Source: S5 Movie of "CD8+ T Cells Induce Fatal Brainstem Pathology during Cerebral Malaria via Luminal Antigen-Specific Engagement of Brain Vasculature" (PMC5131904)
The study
The authors infect mice with Plasmodium berghei ANKA (PbA), a model of human cerebral malaria, and use two-photon microscopy in living, anaesthetised mice to film immune cells and blood vessels.

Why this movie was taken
It compares parasite-specific CD8+ T cells in the brain and in a peripheral tissue of one mouse. A wild-type mouse received 10,000 naive OT-I CD8+ T cells (which recognise an ovalbumin peptide) carrying the fluorescent protein mCerulean, and was infected a day later with PbA expressing ovalbumin and mCherry. Filming was on day 6 after infection. Left panel ("CNS"): brain, through a thinned skull window. Right panel ("Ear"): ear of the same mouse. Green: the T cells (labelled "CTLs"). Red: blood vessels filled with Evans blue; green over red looks yellow. Views are projections of 3D time lapses. The file opens with a title card. Clock in hrs:min, reading 01:00 at the end; frame interval not stated. Scale bar 30 µm.

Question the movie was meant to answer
Where are the parasite-specific CD8+ T cells relative to blood vessels in each tissue, and how do they behave over time?

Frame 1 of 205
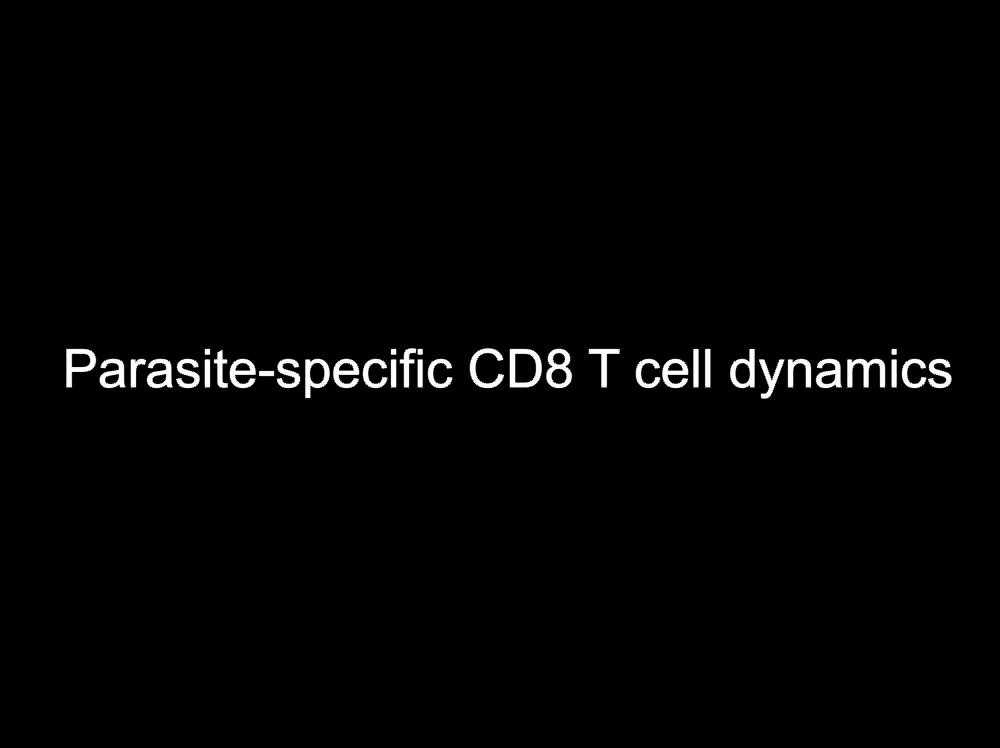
The system is an effector CD8+ T cell response meeting the vessel walls of two organs in one infected mouse. OT-I cells carry a T cell receptor for an ovalbumin peptide shown on MHC class I, so a parasite expressing ovalbumin makes them parasite-specific. Blood-stage PbA lives mostly inside mature red cells, which show little MHC class I, although rodent parasites can also infect erythroblasts that do display it (PMC4366679). In other work, dendritic cells cross-present parasite antigen in the spleen, and the primed CD8+ T cells multiply, gain perforin and granzyme, and enter the blood within about a week. Brain endothelium also takes up parasites and cross-presents their antigen, giving these T cells a possible target at the vessel wall; in brain microvessels this starts around day 6 (PMC4457820).

Day 6 therefore falls at the threshold of cerebral disease, whose signs typically emerge on day 7 in the same work. Brain vessels are sealed by tight junctions and backed by perivascular spaces, whereas skin vessels generally restrict leukocytes less. mCerulean marks the T cells and Evans blue, bound to plasma albumin, marks the vessel lumen, so the comparison can test whether cells flow past, crawl inside, arrest, or leave the vessel, and whether the brain differs from the ear.

So far there is only a title card, so the frame gives no evidence about T cell position, movement or vessel integrity.

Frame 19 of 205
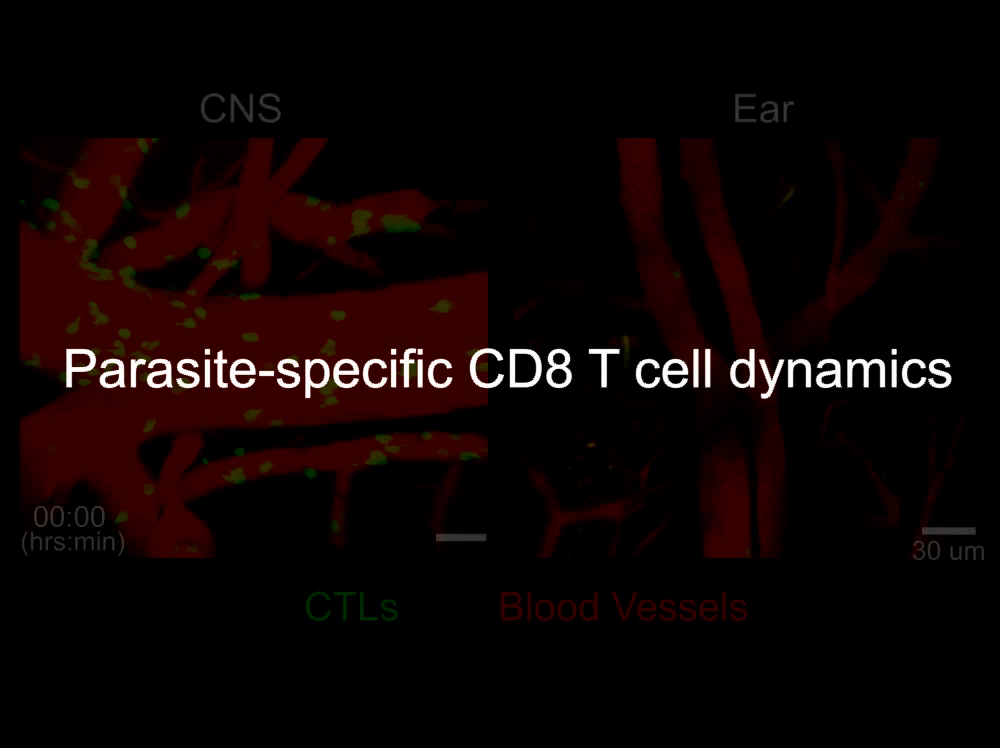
At clock zero, parasite-specific CD8+ T cells are already gathered along the brain's vessels, while the ear of the same mouse has almost none. Dozens of mCerulean-positive cells overlie or line the brain vessels, with a string of them near a branch point, and few lie in the dark tissue between. The ear's few elongated or speckled signals may be skin autofluorescence. Because both organs share one blood supply, this contrast points to local retention in the brain, probably through inflamed endothelium displaying ICAM-1, VCAM-1 or antigen on MHC class I, although the brain field also contains more and wider vessels.

Many brain T cells are compact or drawn out with a tail, shapes expected of cells held on or crawling along a wall; cells carried freely in the blood would usually blur into streaks. Those wide, branching trunks, the main one roughly 80 µm across, are probably surface veins or venules. A projection cannot separate cells inside the lumen from cells just outside it, and with the image still fading in, leakage cannot be judged.

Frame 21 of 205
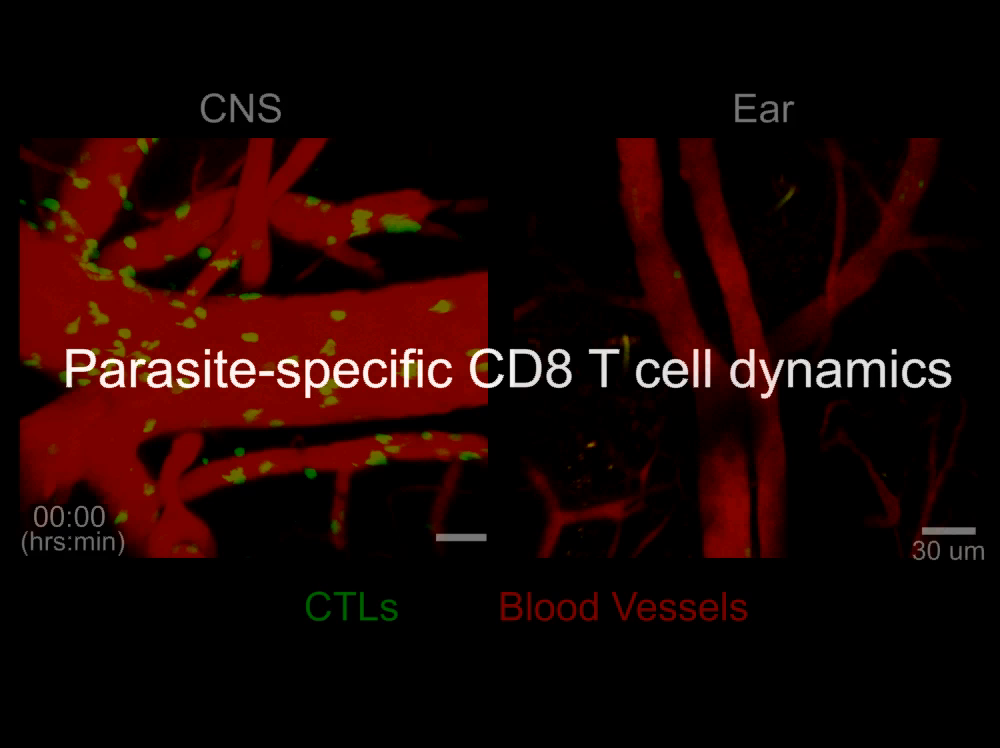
The T cells have not moved, because the clock still reads zero and this is the same instant brightening into view. The clearer picture does show more about their positions. Most brain T cells overlap the Evans blue, but several at vessel margins show mCerulean alone, including a flattened cell lying along the upper edge of the largest trunk and rounded ones beside the narrower vessel below it. Those cells sit at or just outside the edge of the dye-filled lumen, so some may already be perivascular, although a cell pressed against the inner wall could displace dye and look similar.

Evans blue stays largely within sharp vessel outlines in both organs, which argues against gross albumin leakage at the start, though the display could hide faint leakage. The ear vessels hold at most a few small mCerulean-like spots, supporting the earlier contrast.

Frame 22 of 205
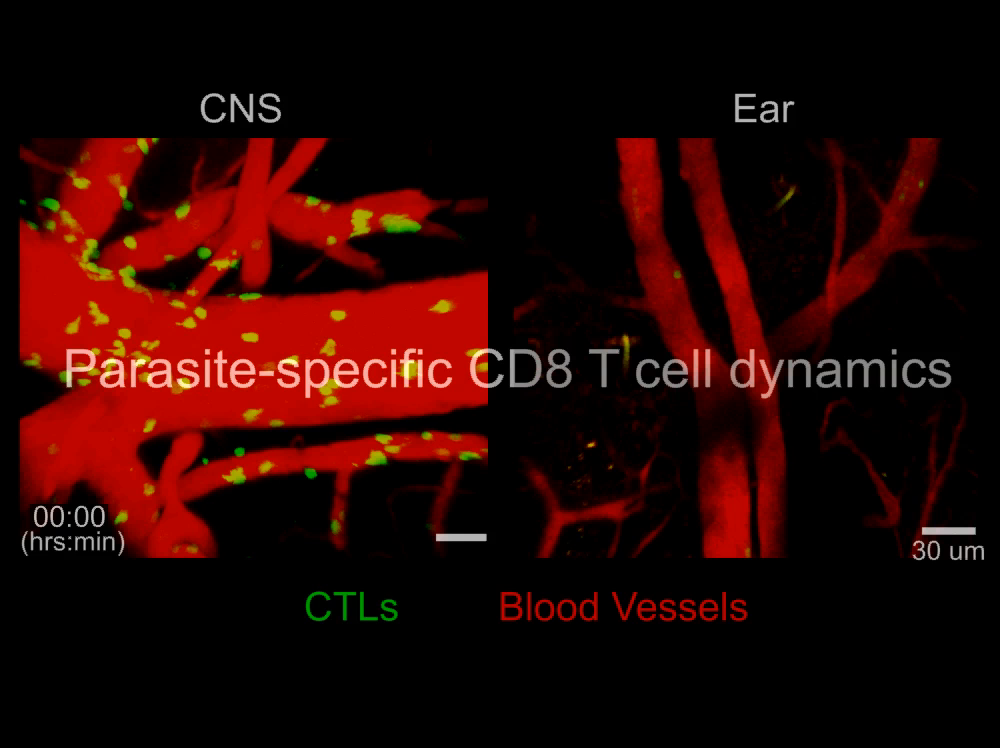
The T cells have not moved between these frames: the clock still reads zero and every cell keeps its place and shape while the same instant brightens, so nothing can yet be said about crawling, arrest or exit from the vessel.

The clearer view does show that the brain T cells are spread unevenly along the vessel surfaces. They crowd in a chain where a side vessel meets the large trunk, and elsewhere sit singly or in small clumps. Venous junctions can have slower, disturbed flow, which would favour adhesion, and the endothelium there may also display more adhesion molecules or antigen; both are guesses here. Several cells over the trunk have a broad body and a narrow tail, as polarised, migrating T cells do, but only later time points can show whether they are crawling. The ear vessels still carry almost no such cells.

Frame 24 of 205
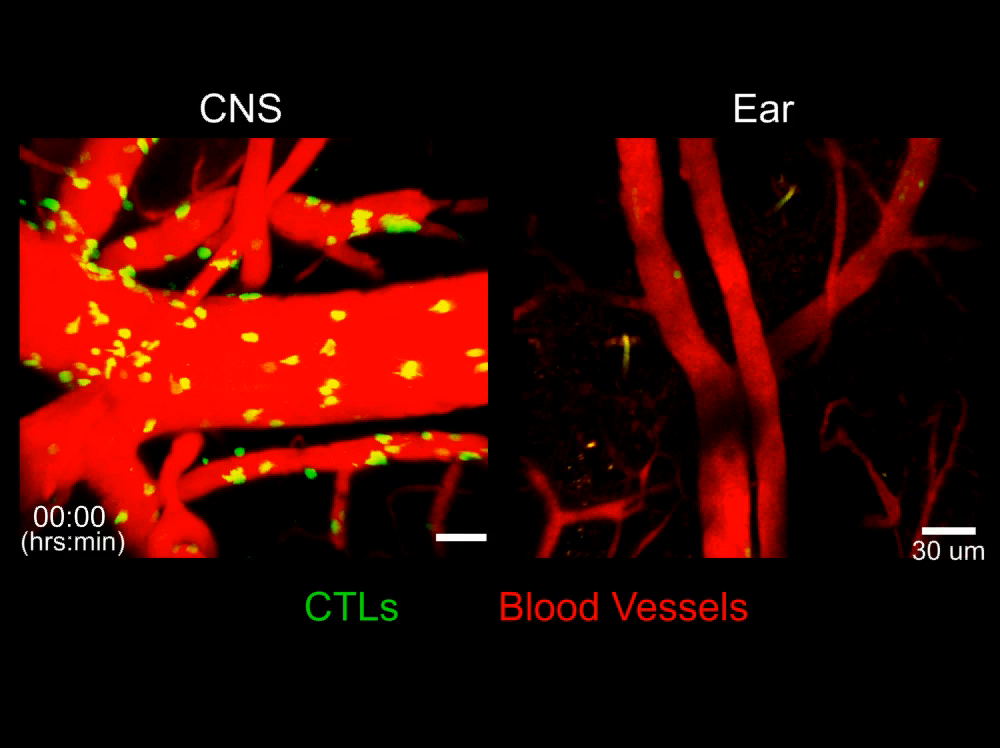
The T cells still have not moved: the clock reads zero and each cell keeps its place and outline as the title clears. The unobstructed brain view does correct the last note. Besides the chain at the upper junction, a second loose group of about 15 cells lies over the large trunk where the lower branch joins it, so both main gatherings are at venous confluences. That fits the idea of local adhesion there, without showing whether flow, adhesion molecules or antigen is responsible.

In this group the narrow ends of the elongated cells point in different directions. Cells simply dragged by blood would tend to align with the flow, so these are probably polarising on their own while attached to the wall. A few cells over the trunk are much dimmer; they may lie deeper, behind blood that absorbs light, or carry less mCerulean. Cells on the far wall could therefore be undercounted.

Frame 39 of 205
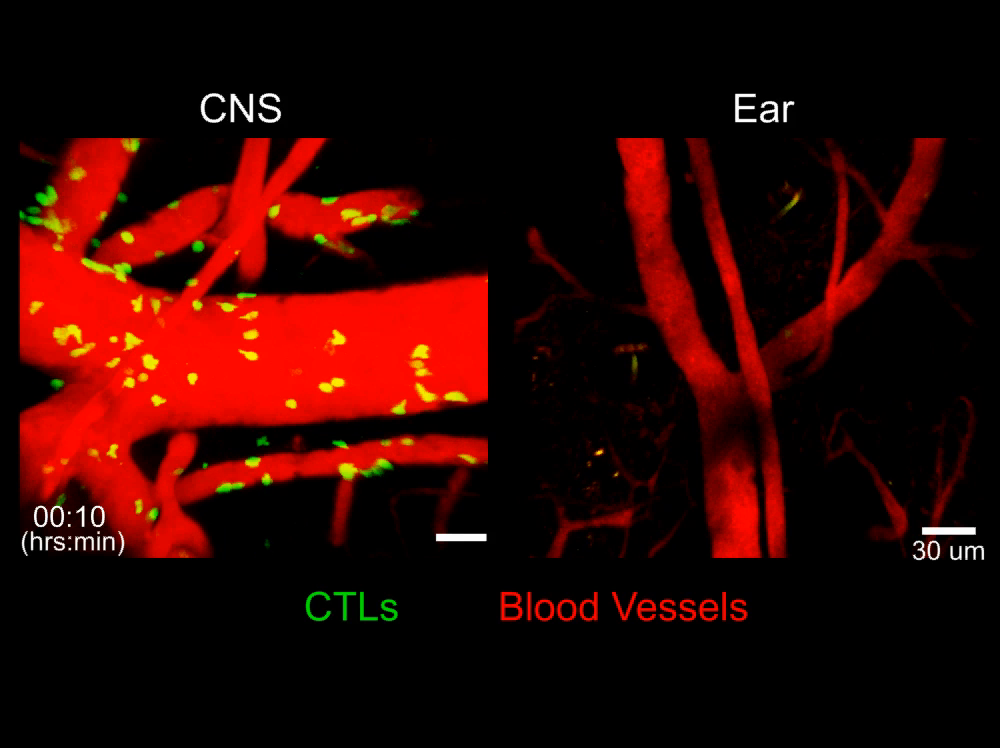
The brain's T cells are now visibly behaving as attached cells: over ten minutes some crawl along the vessels while others stay arrested. Over the large trunk, a touching pair and a single cell near the confluence hardly move, while neighbours change shape and rearrange, and the crowd at the lower branch loosens. Integrin adhesion to ICAM-1 or VCAM-1 could support crawling; antigen-triggered stopping is one possible reason for arrest.

At least one cell is probably already perivascular. It sits in the dye-free gap beside the narrow lower vessel, turns from round to irregular, and creeps roughly 13 µm, while a rounded cell near the crossing vessels stays put. I see no cell clearly crossing a wall, and no obvious Evans blue leakage.

In the ear, mCerulean-like spots come and go without accumulating, probably cells passing in blood. The slimmer vessel of the ear pair narrows, suggesting an arteriole constricting.

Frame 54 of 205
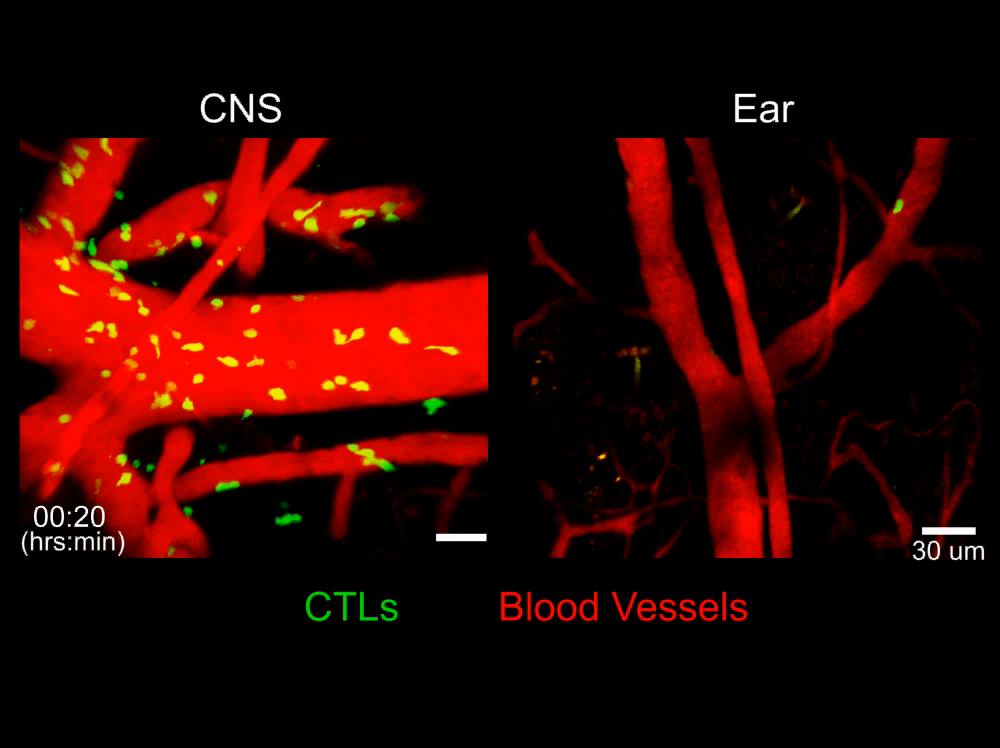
Parasite-specific T cells now appear to leave the dye-filled brain vessels. Near the small side branch of the narrow vessel, a cell overlying the dye reaches the lower margin at 00:11, stands just outside it at 00:12, and then turns irregular and creeps off into dye-free tissue. A second cell shifts from the narrow vessel's upper margin at 00:17 into the gap at 00:18, and crosses to the large trunk's lower margin by 00:20. Both tracks look like exit, but a projection cannot say whether each cell began inside the lumen or already on the outer wall. No wide Evans blue leak accompanies them; a very faint local haze begins in the gap nearer the confluence, too weak to separate from an out-of-focus vessel.

Over the large trunk, other cells stay arrested. The touching pair and the single cell near the confluence have now held their places for the full 20 minutes, with a third cell joining the pair, while cells farther along have dispersed and many near the confluence stretch and reposition. The long hold would fit antigen-dependent arrest, but strong adhesion alone could do it.

In the ear, one T cell crawls about 95 µm along the branch vessel, away from the junction, in ten minutes. About 10 µm/min is crawling speed, far below blood flow, so ear endothelium can support adhesion, but few cells use it.

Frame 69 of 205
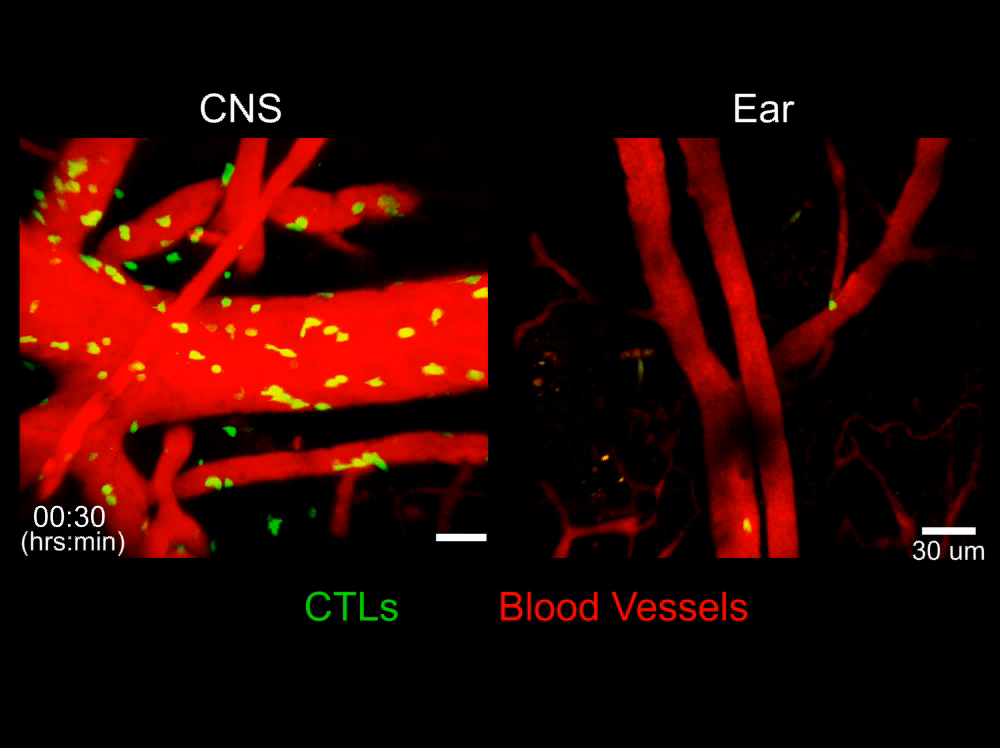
The brain's T cells divide between long arrest and crawling on the same vessel walls. Over the large trunk, the touching pair has now kept its place for 30 minutes, and so has the single cell near the confluence, which has moved only a few micrometres. Another cell has stopped and rounded up since about 00:24. Around them, crawling cells keep passing: some pause beside the pair and move on, a new clump of about four cells gathers nearer the lower wall, and the cluster on the narrow vessel loosens and re-forms. Brief contacts fit integrin-based patrol; stops this long suit antigen recognition or very firm adhesion.

Outside the dye, the cell that crossed the gap follows the trunk's margin out of view at about 10 µm/min, while the irregular cell beyond the narrow vessel stays put, shifting under 10 µm. Evans blue shows no wide leak. A faint patch in the gap nearer the confluence brightens slightly, so a small local leak, or a deeper vessel drifting into view, cannot be excluded.

Ear T cells only visit. The earlier crawler vanishes within two minutes, probably detaching, another appears briefly, and a late arrival crawls along the main trunk as one more appears on the branch. The ear's slim vessel widens from about 10 to 16 µm between 00:27 and 00:29, supporting an arteriole that now relaxes without bringing accumulation.

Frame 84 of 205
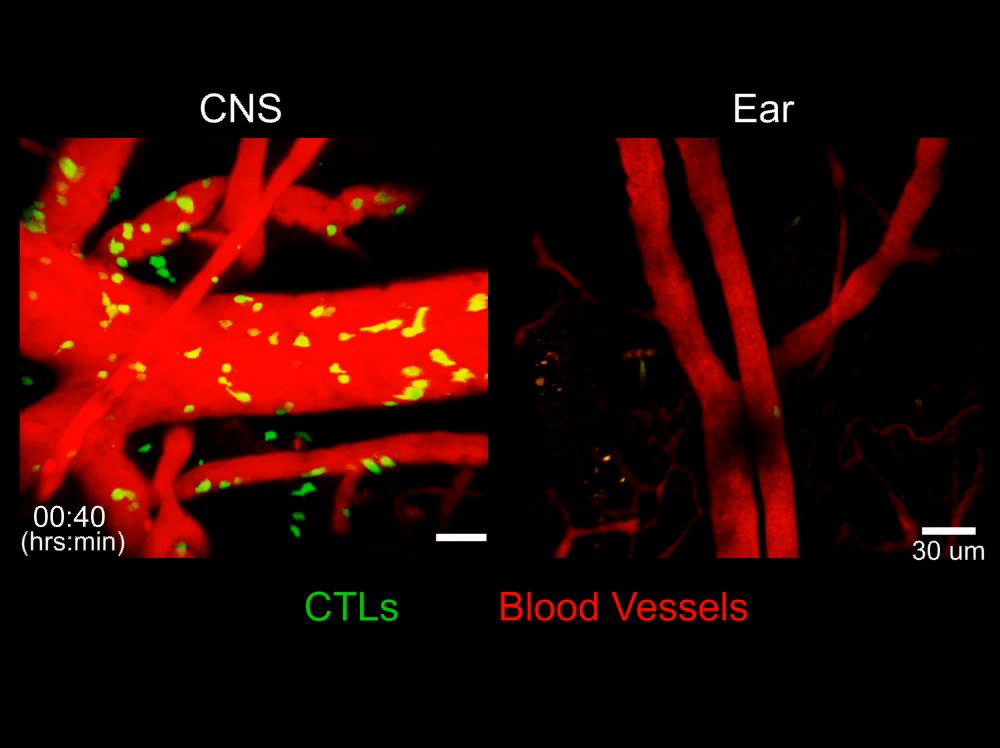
The brain's T cells now split clearly into two behaviours on one wall. Over the large trunk, several rounded or dim cells keep their places for the full ten minutes. The single cell near the confluence has now been arrested for all 40 minutes, and its mCerulean slowly dims; of the old touching pair, one cell still holds its spot while the other is lost as a passing clump sweeps over it. That clump travels roughly 70 µm along the trunk, about 7 µm/min, rearranging as it goes. Other cells creep in different directions, so flow alone cannot explain the movement; integrin-based crawling can. The arrested cells may have met antigen, or may be held by adhesion alone.

T cells outside the dye also migrate. One between the trunk and narrow vessel advances about 24 µm, then pauses; several beside the upper side vessel gather into a cluster, probably perivascular. I see no clear wall crossing. Evans blue shows no wide leak, though the faint patch in the gap brightens a little more.

In the ear, two cells crawl down the branch toward the junction at about 10 µm/min, opposite to the earlier crawler, so some probably move against flow; they meet, then fade from the branch. From 00:36 another crawls along the slim vessel. Visitors still do not accumulate.

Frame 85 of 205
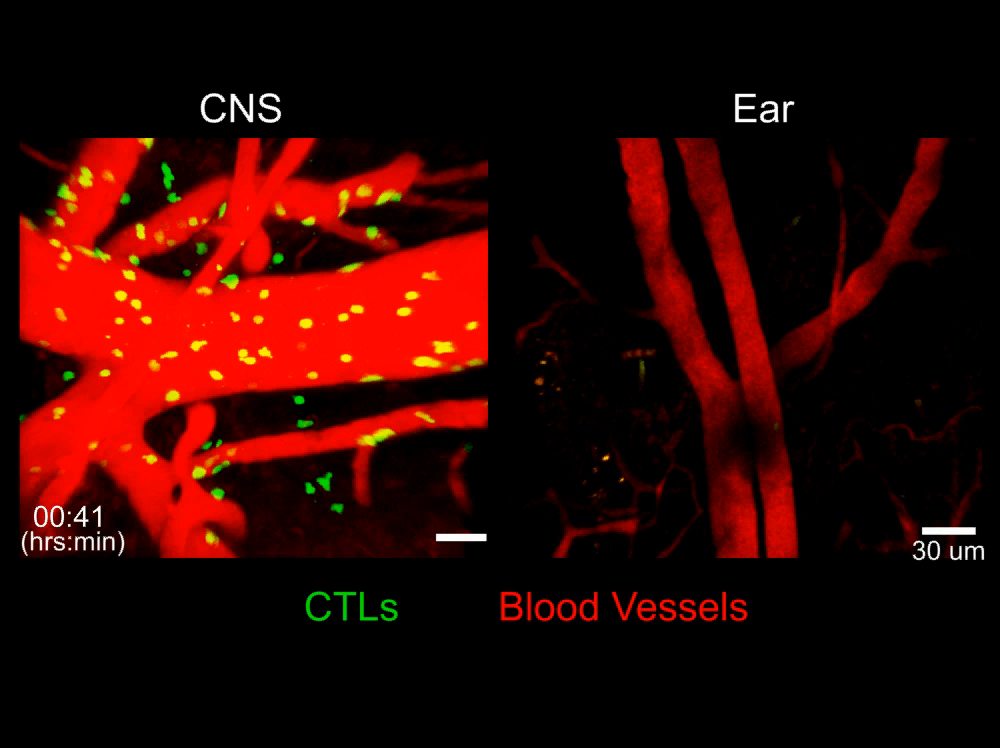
The brain's T cells almost certainly did not rearrange this much in one minute. The same branching vessels have shifted and tilted together by roughly 8 to 18 µm, Evans blue is abruptly brighter, and side branches that were sharp at 00:00 and had since faded are back, while the ear runs on smoothly. Brain imaging was probably interrupted and refocused at a slightly different position or depth, so individual cells cannot be followed across this step, and the higher cell count need not mean recruitment.

What persists is the pattern. Many T cells still overlie the trunk, now mostly compact and evenly scattered rather than elongated and clumped. They may have rounded up during an unseen gap, or another part of the wall is being sampled. T cells also still occupy dye-free spaces, with two between the trunk and narrow vessel and three beyond it, supporting a lasting, probably perivascular population. The faint tissue haze could come from brighter imaging, so it is not evidence of leakage.

In the ear, the faint cell on the slim vessel shifts about 9 µm along it, a crawling pace, and still no cells accumulate.

